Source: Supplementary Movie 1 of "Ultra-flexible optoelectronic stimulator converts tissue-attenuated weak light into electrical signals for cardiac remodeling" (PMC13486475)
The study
The authors build a thin, flexible photovoltaic device (OES) from a (Bi,Sb)2Se3 semiconductor on polyimide, designed to turn near-infrared light into local electrical stimulation, and test it on cultured heart cells and in rat and pig hearts.

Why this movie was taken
It tests the device on cells under different light levels. Primary neonatal rat cardiomyocytes were cultured on OES substrates micropatterned with 100 µm-wide grooves and loaded, after 7 days in culture, with the calcium dye Fluo-4 AM (green, brighter when calcium rises). Widefield fluorescence. Conditions are labelled in the frames: Blank (no light), LPL (low power light, 0.247 mW/cm2) and HPL (high power light, 7.62 mW/cm2). The first frame is Blank and the last HPL, so they appear to be shown one after another, apparently in different fields; the LPL section was not checked. The text mentions stimulation at 1 Hz. The paper does not say what the dark diagonal bands are. No clock or scale bar is seen; frame interval and playback speed are not stated, and many frames are duplicates.

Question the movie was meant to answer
Does calcium activity in the cardiomyocytes differ between no light, low-power light and high-power light, and if so, how?

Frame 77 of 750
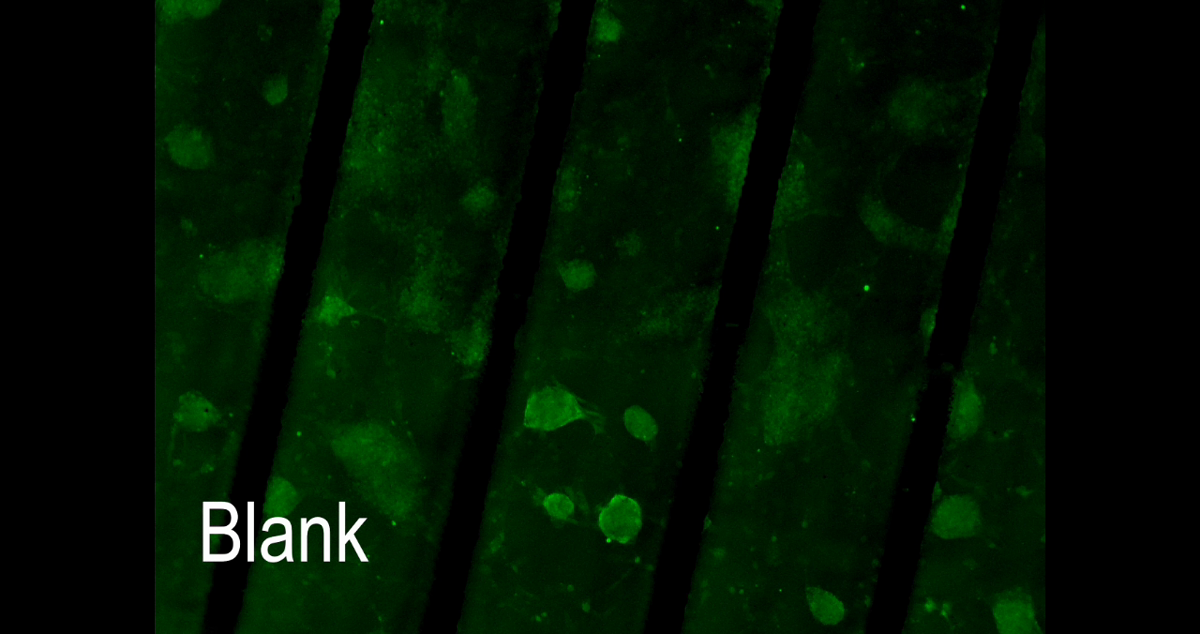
These neonatal rat cardiomyocytes sit in the unlit condition, and most hold a low Fluo-4 signal, consistent with resting calcium or the interval between beats; one frame cannot tell these apart. The culture is sparse after 7 days: a few compact cells, some with short tapering processes, stand out against broad, flat, faintly granular cells. The compact cells may be brighter simply because they are thicker or took up more dye, since Fluo-4 is not ratiometric and widefield sums light through depth. Some of the flat cells could be fibroblasts, which commonly persist in such preparations. Cells lie in the strips between the dark bands and some abut their edges, while few visible contacts join neighbours, so electrical coupling through gap junctions is probably patchy.

In cardiomyocytes generally, depolarisation opens L-type calcium channels, and the entering calcium triggers further release from the sarcoplasmic reticulum through ryanodine receptors. Calcium then drives contraction until SERCA and the sodium-calcium exchanger clear it. Neonatal cells often fire spontaneously, so Blank sets the baseline. The experiment asks whether photocurrent from the illuminated substrate depolarises cells enough to trigger this cycle, and whether low and high light power differ in recruiting, pacing or enlarging calcium transients.

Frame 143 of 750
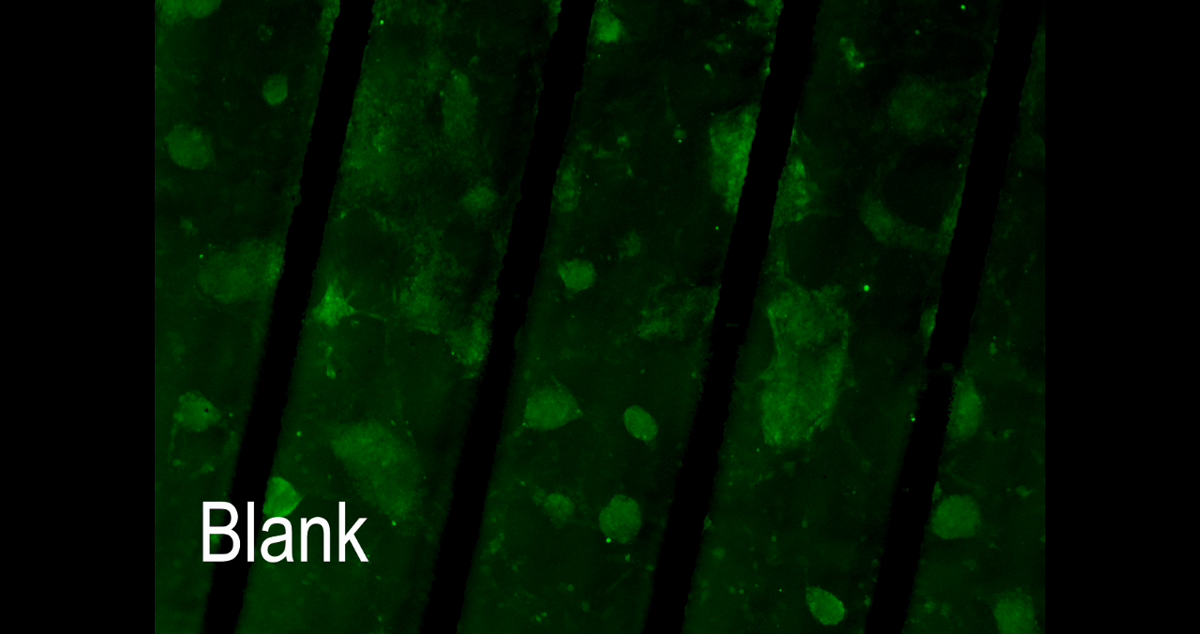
Without light, the cells are already firing spontaneous calcium transients, locally rather than as one beating sheet. The cluster of three compact cells that stood out earlier, with a fine process on one, soon falls to low Fluo-4 signal together and stays low, as expected once SERCA and the exchanger clear calcium. Their brightness was therefore partly a transient, not just thickness or dye loading as I suggested. Other cells then take turns, including cells left of the first band and, more than once, an oval cell near the bottom by the fourth band.

Just before this frame a much larger group fires: the flat cells filling the upper second strip, with rounded cells left of the first band and a few in the middle strip. As that group clears, the broad flat cell beside the third band brightens across its body and margins, along with flat cells on both sides of that band higher up and a compact cell at the first band. The flat cells' rise makes them plausible cardiomyocytes, though fibroblasts also signal with calcium. Firing that moves on to cells farther along suggests a slow relay between coupled islands, although separate pacemakers could fire in this order by chance.

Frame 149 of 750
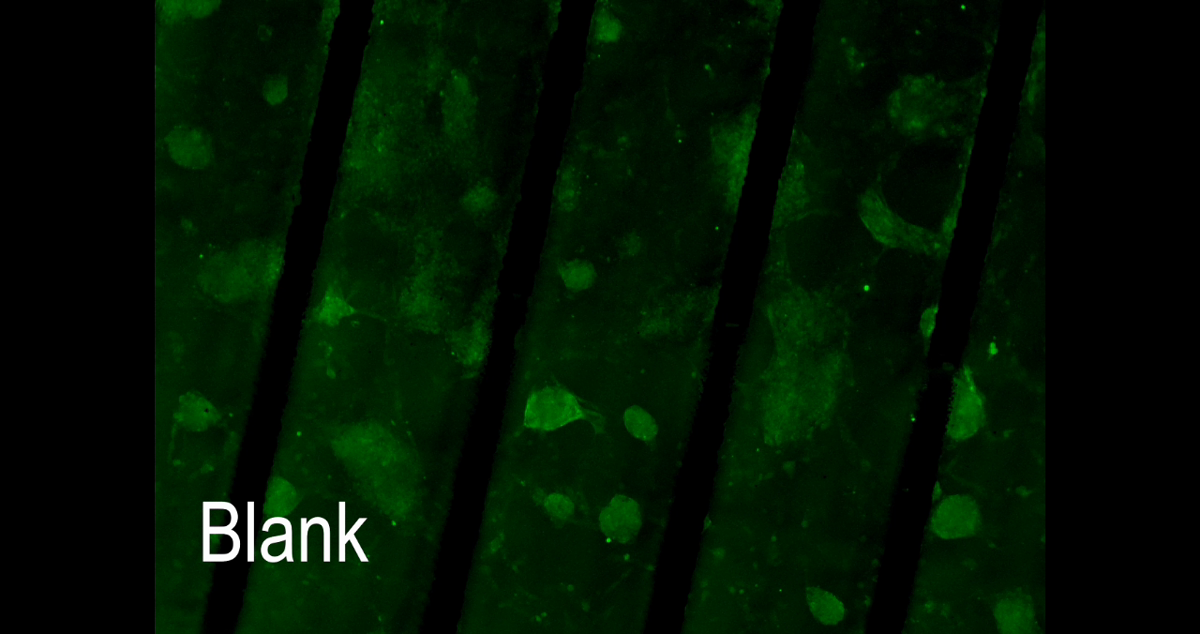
Activity moves on across the unlit culture: the upper second strip fired first, then the cells at the third band, and now those at the fourth. The broad flat cell by the third band, the pair flanking that band higher up and the compact cell at the first band lose Fluo-4 signal, presumably as SERCA and the exchanger clear their calcium. In the same single step, the curved cell abutting the fourth band, the flat cell above it and cells on both sides of that band brighten by roughly 30 to 45%.

Neighbouring groups therefore change in opposite directions, but the order looks like a relay more than unrelated clocks. It is very slow if so. If the strips are the 100 µm grooves and the file plays at 25 to 30 frames per second at the stated 2× speed, it covers less than 1 mm/s, against about 150 mm/s in paced neonatal rat monolayers (PMC10920281). Long delays at weak contacts or a chemical signal could explain that, and so could chance timing. The compact cell with a process in the middle strip also brightens, well behind the apparent front, so a simple sweep does not account for everything. The two rounded cells below it and a round cell right of the fourth band rise only weakly, while several other rounded cells stay steady.

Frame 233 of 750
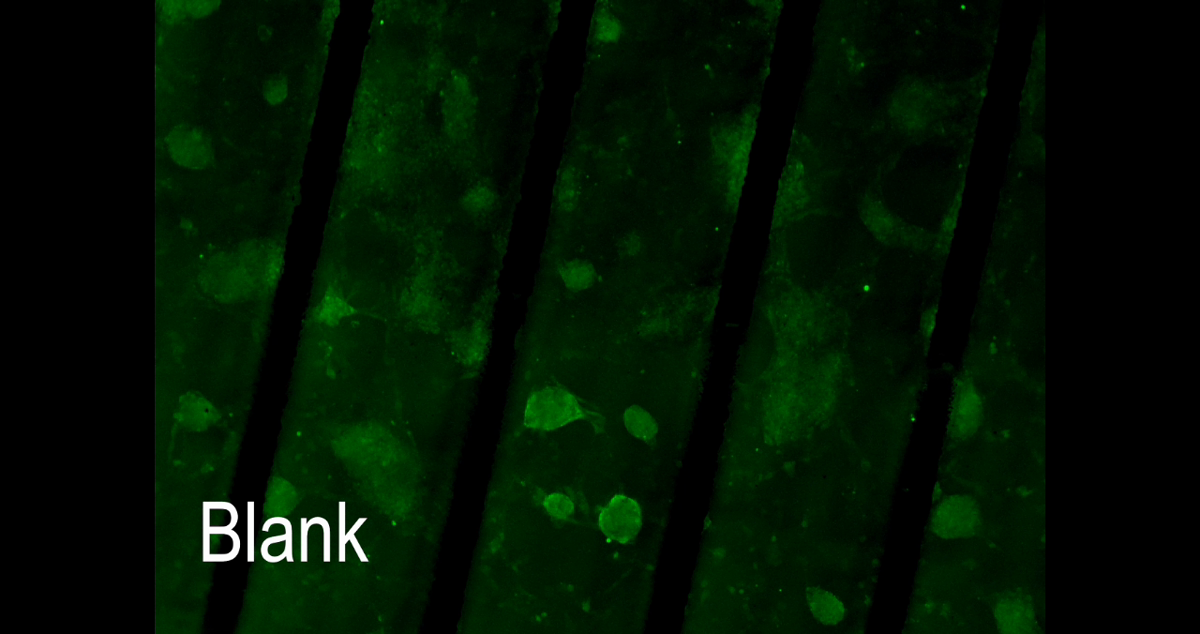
The unlit cells repeat much of their earlier firing order after a quiet stretch. The middle-strip cell with a process and the fourth-band group first return to low Fluo-4 signal, consistent with calcium clearance. The cells flanking the fourth band then flare and subside again while the curved cell and the flat cell above it stay low, so that group does not always fire together. A lone oval cell near the bottom, left of that band, brightens several times on its own.

Near the end the large group in the upper second strip fires again, with cells left of the first band and in the middle strip, and the third-band group follows in the next image. The same two steps in the same order, about 84 file frames after the first time, support a relay between weakly coupled islands over wholly independent pacemakers. The last step differs: the fourth-band group stays low, and instead the process-bearing cell and the two rounded cells below it are bright together, a repeat of the original trio. Last time those two rose only weakly as the process-bearing cell fired and cleared, so coupling within the trio may be intermittent, or separate pacemakers may sometimes coincide. The oval neighbour beside them stays steady. The trio's rims are brightest, perhaps because calcium enters at the surface: in rats the first T-tubules appear only after the first postnatal week (PMC12062141), although rounded cell shape could contribute.

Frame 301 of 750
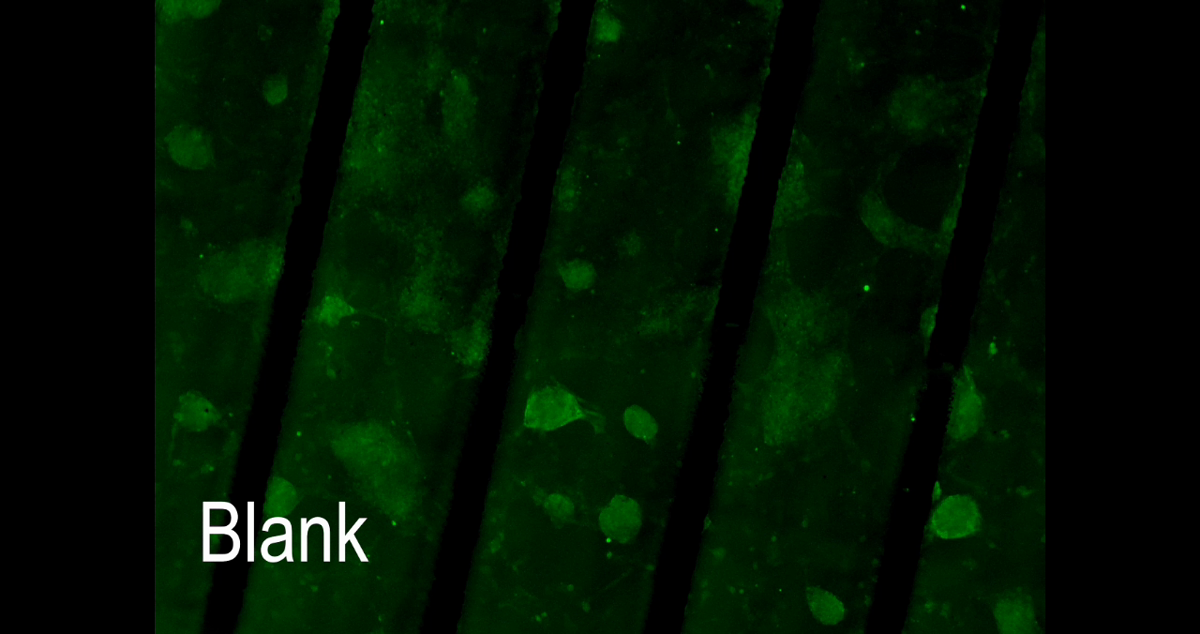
The unlit cells spend most of this interval at rest and then fire in another short sequence. The trio clears its calcium soon after the previous frame and stays low, while a few single cells near the first band rise briefly. Late on, two rounded cells left of the first band brighten together. Some rounded cells that looked quiescent were therefore simply between beats, although the oval cell beside the trio still has not visibly fired.

In the next image the fourth-band group flares strongly, with the curved cell and the flat cell above it rising by more than half, and the trio's two rounded cells fire at the same moment. Both groups are clearing by now, and the process-bearing cell and a round cell right of the fourth band take over. The process-bearing cell therefore fires just after its two rounded neighbours, not without them. Those two have so far been strongly high or low together, so they are probably coupled or share a driver, while their timing against the process-bearing cell changes from one episode to the next. This time the upper second strip and the third-band group stay silent, so a relay need not start in the same place. The process brightens with the body, so the calcium rise reaches that extension. The round cell's rim is strongest, again fitting surface calcium entry, though shape could still explain it.

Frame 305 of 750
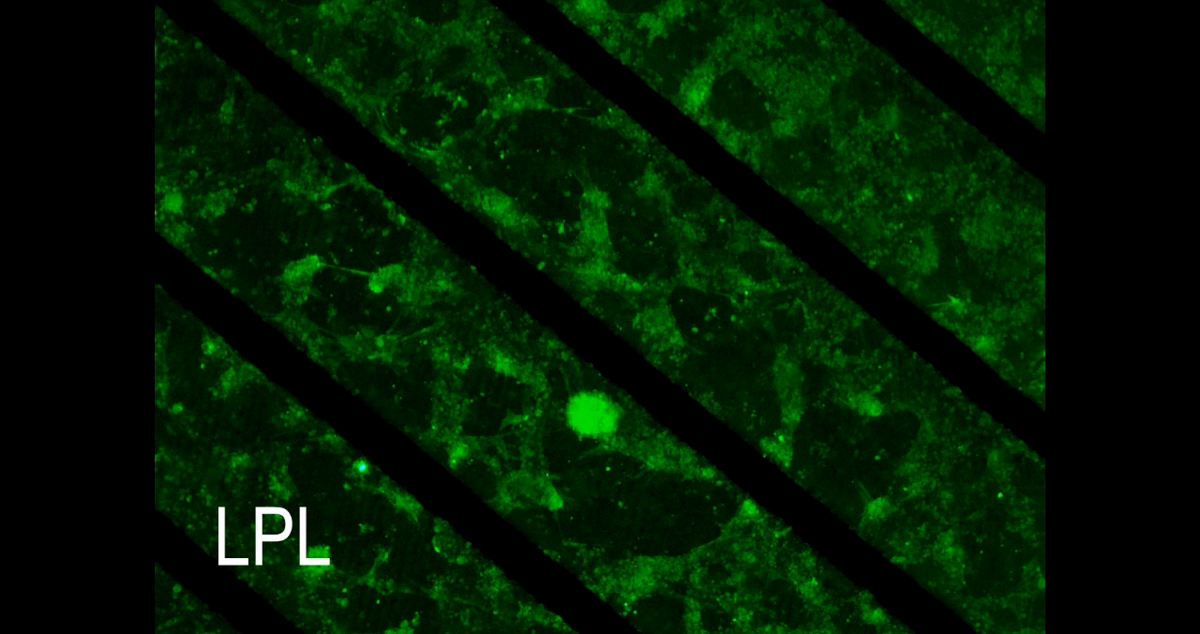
The low-power-light condition begins here in a different field, so the brighter Fluo-4 signal cannot be read as these cells' response to light. These cells form a much denser, nearly continuous network, with flat granular bodies merging around empty gaps. In the middle strip, two compact cells are joined by a thin straight process. More contacts should give more routes for gap-junction coupling, so if this field fires more synchronously than the unlit one, cell density could explain it as well as light. More cells and different dye loading could also account for the higher overall signal.

One round cell is far brighter than its neighbours, near saturation. It may be in mid-transient, calcium-overloaded and dying, or simply thick and dye-rich; whether it falls again will help separate these. The granular signal may partly be dye trapped in organelles, which would not follow beats. No calcium transient can yet be identified under low light.

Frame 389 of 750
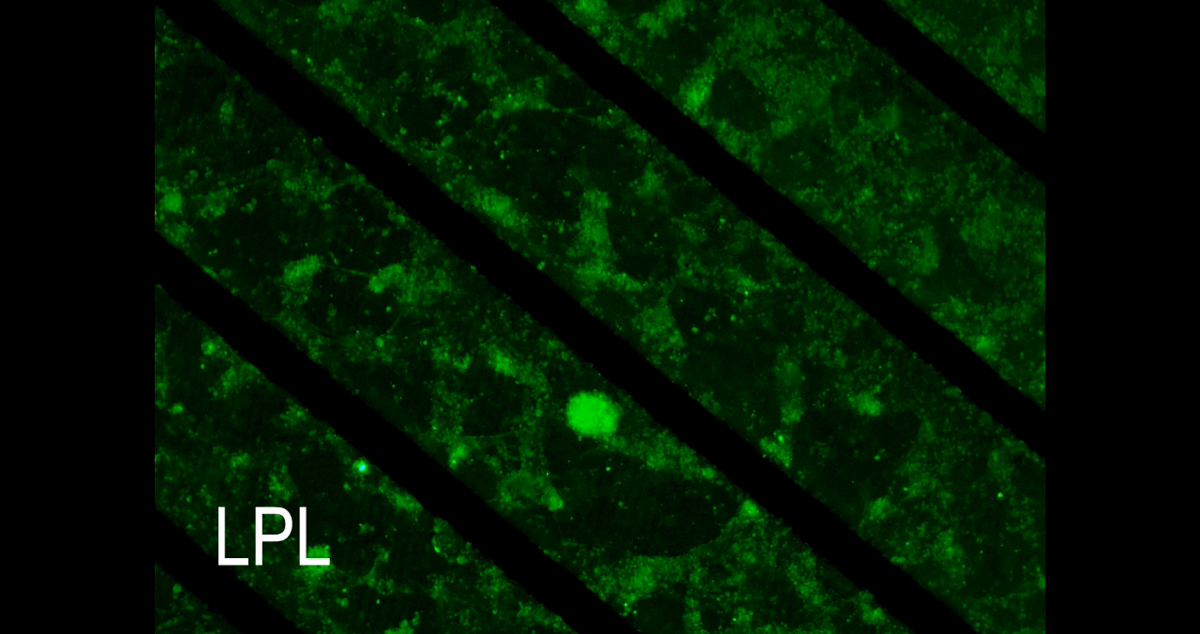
Under low light the network is beating repeatedly and almost in unison. Frame 305 was already at a peak. Fluo-4 then falls and rises again several times, with peaks near frames 317, 335, 353, 365 and 380, and has cleared by now. The fine processes and thin cell margins in several strips rise together, many by 40 to 60%, and return close to their low level between beats, as expected if SERCA and the exchanger remove calcium. Cells in the middle strip begin to rise slightly before the upper strip in the last beat, so the unison is near but not perfect.

The beats come about 15 file frames apart. At the 2× playback given on the movie's title card that is about 1 s if the file runs at 30 frames per second, which is not stated, so it fits 1 Hz without proving it; there are also only about two and a half images per beat. This shared rhythm contrasts with the taking of turns in Blank, but a dense network can also beat together without stimulation.

The granules rise by only about 5% with each beat, which argues against flickering excitation light and fits dye trapped in organelles or debris. The very bright round cell changes by only about 3%, similar in absolute size to the light around it, so this is probably spill from neighbours. It is probably overloaded, dying or simply dye-rich.

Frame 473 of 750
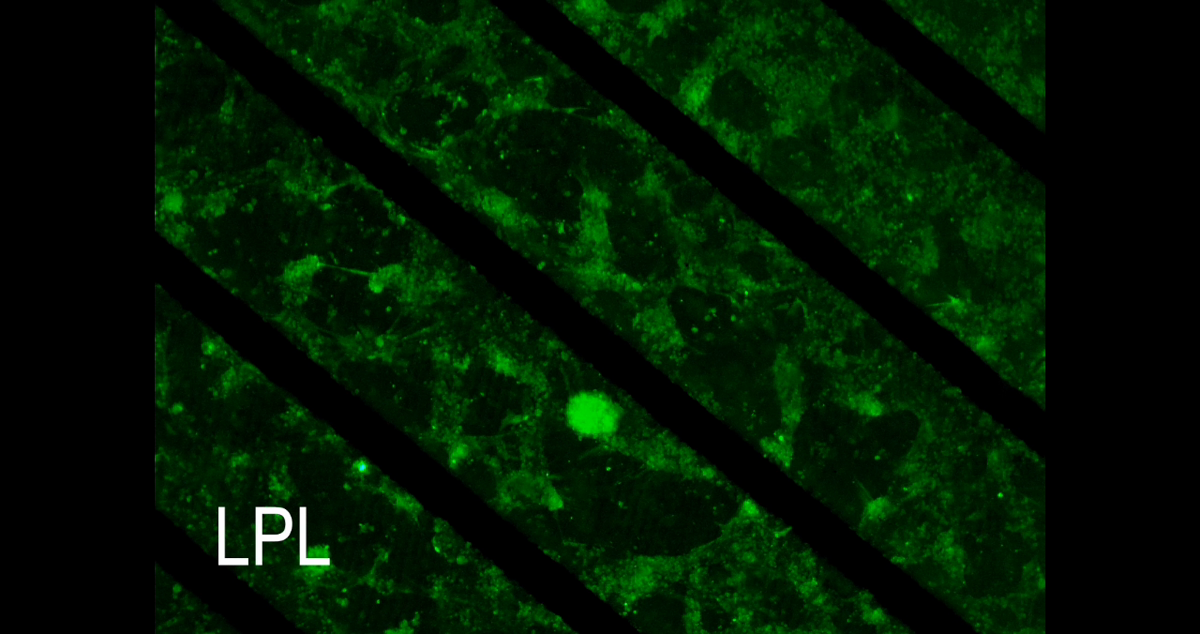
The low-light network keeps beating, pauses once, and fires again now. Fluo-4 rises at about frames 395, 407, 425, 437 and 449, stays low in the three images after the last of these has faded, and rises again in this frame. The same structures take part each time: the process joining the two compact cells, those cells' edges, the filaments of the upper strip and slender cells farther right. The pause lasts about 24 file frames from peak to peak instead of the usual 12 to 18. It could be a skipped response to the light or the normal variation of a spontaneous rhythm.

Some beats reach the middle strip first. At 407 and 449 its cells are bright while the upper strip is much weaker, and before the 425 beat they have begun to rise while the upper strip is still low. The delay is only a fraction of one image, so it looks like rapid spread from cell to cell or an earlier response where the light drive is stronger.

The granular signal barely follows these beats, which argues against a general change in excitation light. Thin processes may show the rise best because they carry little trapped dye. The shared rhythm could reflect a light-driven stimulus or one spontaneous pacemaker spreading through this denser network, and no light-pulse marker separates these.

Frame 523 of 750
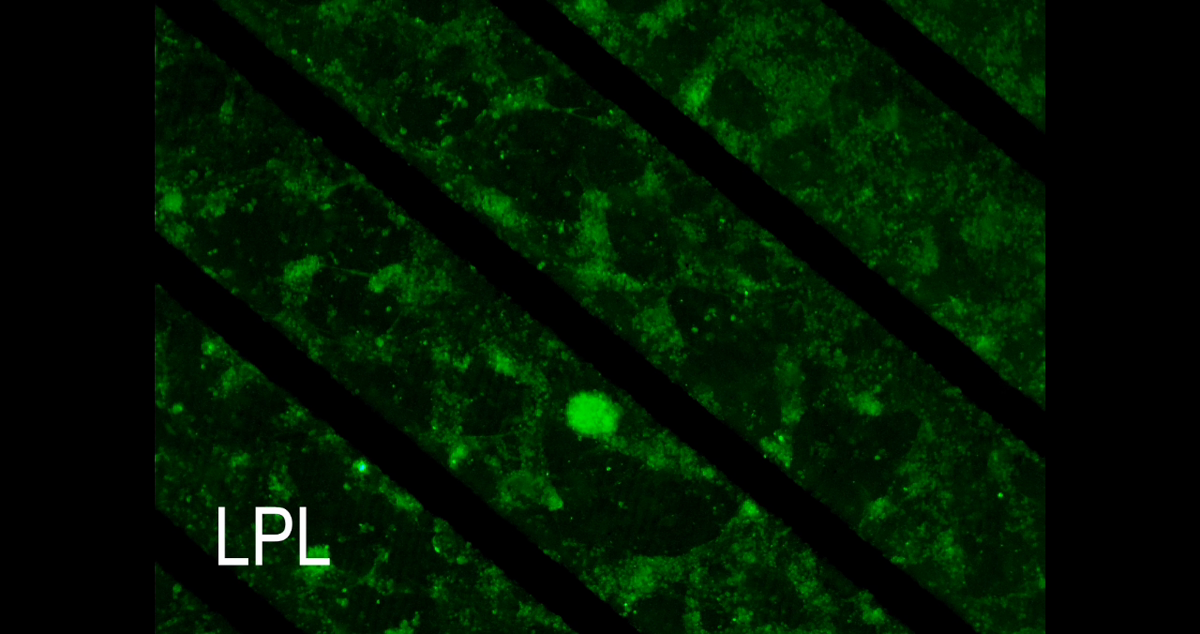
The low-light network goes on cycling calcium, and the same cells take part each time. After the rise in the previous frame, Fluo-4 falls, rises again near 485, rises a third time, peaks once more near 515 and is low by now. The process joining the two compact cells, the upper-strip filaments and the slender cells farther right mostly go up and down together. In the third rise, however, the middle strip fires alone at 497 and the upper strip follows one image later as the middle strip clears, the same order as before. This points to a common driver with a short delay between strips: either light-evoked depolarisation or one dominant pacemaker spreading through this denser network.

Since the pause the beats are again about 14 file frames apart, so the rhythm has recovered its earlier pace. Over the whole low-light section the peaks average 15 file frames apart. The repeated return to low signal shows that these cells clear calcium between beats, probably through SERCA and the exchanger. The granular signal and the very bright round cell stay nearly constant, which argues against flickering excitation or leaking stimulus light, although contraction could move fine processes through focus.

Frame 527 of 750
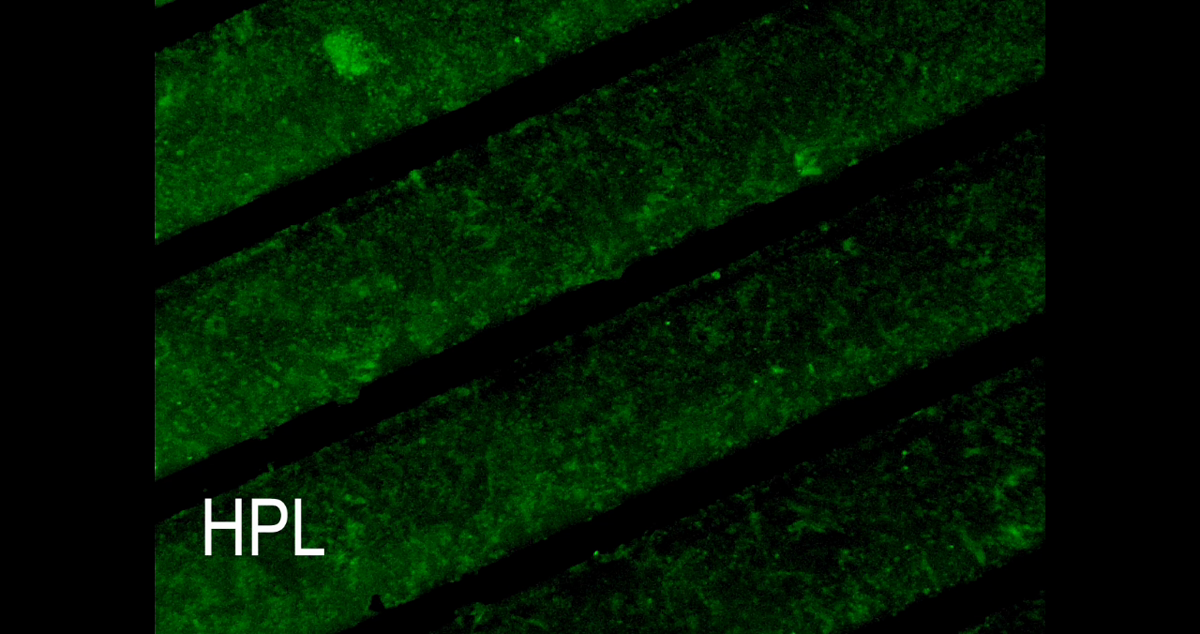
The high-power-light condition begins here in another field, so the Fluo-4 difference from the previous frame is not these cells' response to stronger light. The cells seem to form an almost continuous layer filling each strip, with few of the empty gaps, separate cell bodies or thin processes seen under low light. Slight defocus could also blur the cell borders. If the layer is truly confluent, gap junctions could carry a beat along a whole strip, so apparent cell density now rises from Blank to LPL to HPL and would favour synchrony even without light.

The diffuse signal may be cytosolic calcium, resting or mid-transient, mixed with trapped dye in the granules. It is stronger toward one side of the field, which could mean a calcium difference but also uneven illumination, dye loading or focus. The compact bright cell in the upper strip may simply be thick. No calcium transient can be identified yet; a shared rise and fall across strips would be the evidence for one.

